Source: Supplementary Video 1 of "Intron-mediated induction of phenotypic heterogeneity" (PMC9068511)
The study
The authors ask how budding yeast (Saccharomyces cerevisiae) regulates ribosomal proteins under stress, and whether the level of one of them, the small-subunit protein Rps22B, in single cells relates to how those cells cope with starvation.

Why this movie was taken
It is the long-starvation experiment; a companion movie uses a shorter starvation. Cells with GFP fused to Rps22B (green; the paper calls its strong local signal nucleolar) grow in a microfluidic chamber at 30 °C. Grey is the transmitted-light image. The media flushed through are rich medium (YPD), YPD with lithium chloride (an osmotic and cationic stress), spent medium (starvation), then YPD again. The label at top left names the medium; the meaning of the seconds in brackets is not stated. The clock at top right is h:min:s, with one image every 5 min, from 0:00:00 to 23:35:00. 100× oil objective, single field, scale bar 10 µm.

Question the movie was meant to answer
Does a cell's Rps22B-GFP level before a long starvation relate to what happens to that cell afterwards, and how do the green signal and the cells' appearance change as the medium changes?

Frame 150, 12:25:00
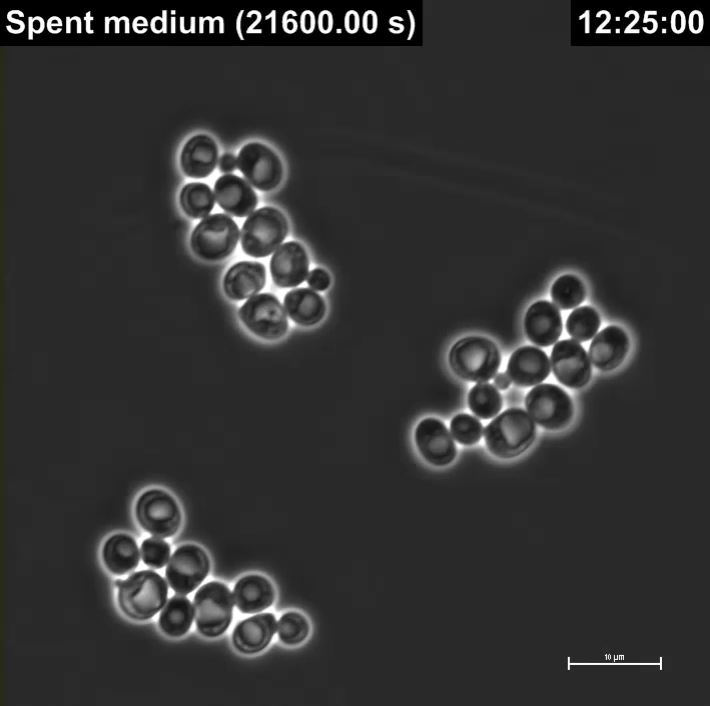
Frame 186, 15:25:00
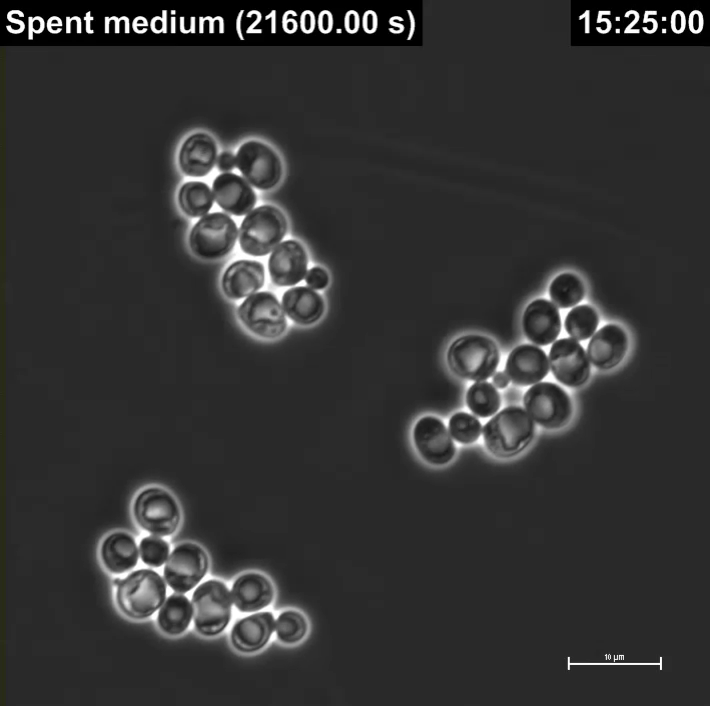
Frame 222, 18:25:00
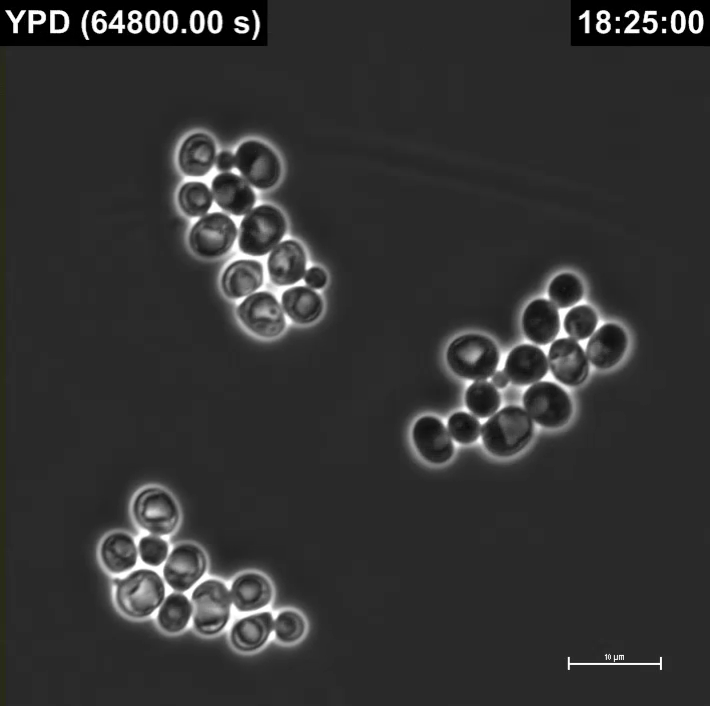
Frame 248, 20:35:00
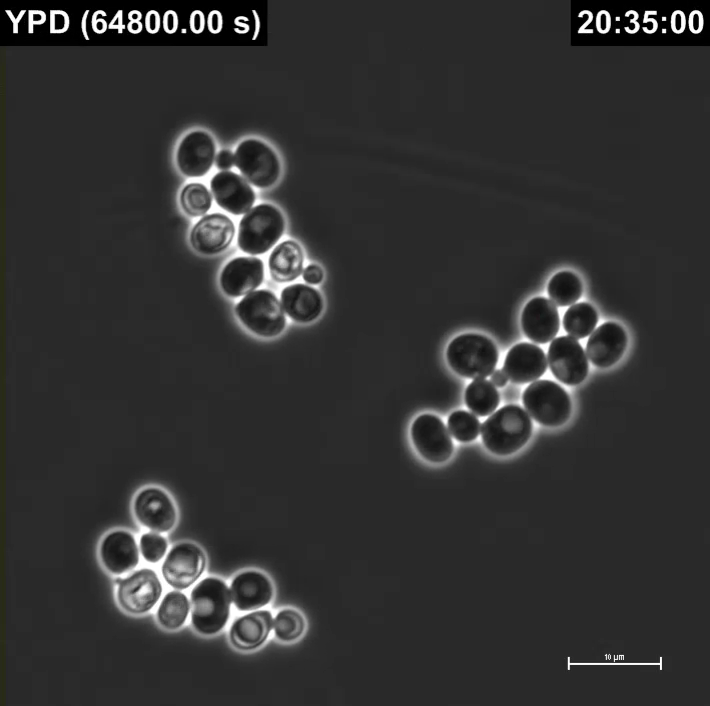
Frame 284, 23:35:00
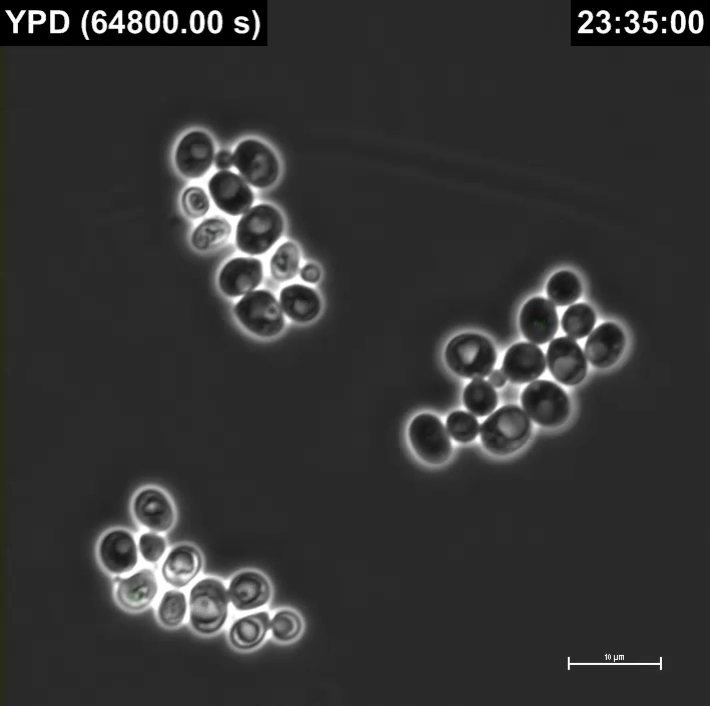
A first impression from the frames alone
Within one lineage, the fastest responders to refeeding were dim for Rps22B-GFP and the brightest cells collapsed. Seen: at 18:25 the three large cells already dark had little or no nucleolar Rps22B-GFP just before starvation (5:40-6:00). The two cells with the strongest patches then (left mother, right-hand cell) paled at 18:50 and 19:15 and later shrank. The top-left cell, which also had a patch at 6:00, darkened later, by about 19:05. These cells share lineage and medium, so the cluster effect that confounds the whole-field comparison is reduced. Inference: low Rps22B before starvation may favour a quick, reversible starved state, or both may reflect age or cycle stage. Two dim cells (lower-left and bottom) also darkened late, and bright right-cluster cells recovered fast, so the link is not strict.

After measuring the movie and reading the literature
Bright yeast collapse is published; fast-recovery link unshown
In one small yeast colony the two cells that burst after feeding were on average the brightest for a ribosomal protein before starvation, which is the paper's own marked example, but among the seven cells that recovered, dimness did not predict who recovered first.

Tests that fail or are missing come first. The within-lineage test gave no support for the claim. Setting Rps22B experimentally, or modelling many colonies, cannot be done with this movie. My death scoring was by eye and not blind.

The first reader proposed that, inside the upper microcolony, cells dim for Rps22B-GFP before starvation recovered fastest while the brightest collapsed. I tracked all three clusters, integrated green before starvation and timed the grey change after refeeding.

The events exist. Seven upper cells darkened between frames 220 and 247; the left mother and right-hand cell paled at about 227 and 232 and shrank. On average over 58-73 these two were the brightest, but at 6:00 the top-left cell, which recovered, outshone the right-hand one. Two buds without detectable GFP also failed, so failure was 2 bright and 2 dark of 11.

The collapse half is published. Fig. 3b,c is this field, with arrows on exactly these two cells; Fig. 3f plots 12 lysed and 47 non-lysed cells; the text says so. My own count agrees only under some choices: 6 v 16 older cells, p = 0.017, but 0.07-0.09 within clusters, 0.085 if one ambiguous cell is scored alive, and 0.58 with late buds. I therefore do not claim an independent confirmation.

The new half is not shown. Upper-middle, listed as dim, was fourth brightest of eleven. Of the four dimmer survivors two were early and two late; of the three brighter, two were early and one last. Across 32 combinations of threshold, window and normalisation no correlation reached p = 0.05, in the cluster (n = 7) or field (n = 22); the strongest, rho -0.68, p = 0.09, runs the other way. The short-starvation movie shows no significant relation (n = 22, p = 0.18), and the two mCherry movies could not test it. Power is poor: seven cells would reveal only a very strong link, so this is lack of support, not proof of absence.

What sets darkening time is open. Paler cells darkened later here (rho 0.61, p = 0.002), but the measure is partly circular and the sign reversed in Video 2. Published work links exit speed to cell volume and chronological age, and fate to pH and respiration; of these only projected cell area was measured here, and it predicted nothing. Shared lineage does not remove age or bud stage.

Conclusion: a published lysis example, joined to a recovery-speed pattern that does not survive counting all the cells.

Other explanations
1. Low Rps22B gives a quick reversible starved state (first reader). For: central and top-right are dim and fast; older upper cells with deaths ranked as never, n = 9, rho 0.63, p = 0.07 by one window and 0.46, p = 0.21 by the later one. Against: survivors null; 2 of 4 dim upper survivors slow; in the right cluster GFP does not predict timing (n = 12, rho -0.14, p = 0.67). About 7%.
2. Depth of starvation change or local surroundings sets recovery time. For: cells paler at the end of starvation darkened later, rho 0.61, p = 0.002, n = 22. Against: partly built into my threshold; within clusters p = 0.10-0.18; in Video 2 the sign reverses, rho -0.27, p = 0.23; upper v right timing p = 0.10. A lead only, about 30%.
3. Age or size confounds GFP and fate. For: most late buds have almost no GFP, and including them removes the death link. Against: area predicts neither darkening (rho -0.16, p = 0.48) nor death (p = 0.26 in older cells). True age not measured. About 40% for the GFP-death part.
4. Imaging artefact. 8-bit overlay with a floor, some saturation, one focal plane: limits ranking of dim cells but cannot make cells pale and shrink. About 10%.

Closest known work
PMC9068511 (passages and figures opened): nearest; same movie, same two cells. Same: low Rps22B, less lysis after long starvation. Differs: no darkening time, no lineage stratification. What would be left as new is dim = faster darkening within a lineage, and my counts do not support it.
PMC5798409 (passages opened): quiescence exit speed depends on cell volume and chronological age, not replicative age below ten divisions. Same: cell-to-cell timing after refeeding. Differs: bud emergence after 7-day culture, no Rps22B.
PMC8594939 (passages opened): cells split by respiration and internal pH, a minority surviving poorly, with a lineage inheritance index. Differs: natural exhaustion, no Rps22B.
PMC3348152 (abstract only, not opened): age-correlated stress-protectant expression and survival.

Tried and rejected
Four darkening thresholds x four GFP windows x sum or density: no association. Within-cluster permutation: none. Area: none. Video 2: no significant link, and the baseline-pallor lead did not repeat. Five death scorings x four birth cutoffs: the death link appears or vanishes with the choice. Lower cluster has only three clear survivors; two of them (L_d, L_e) paled again later. A search for a later test of Rps22B and recovery speed found none.

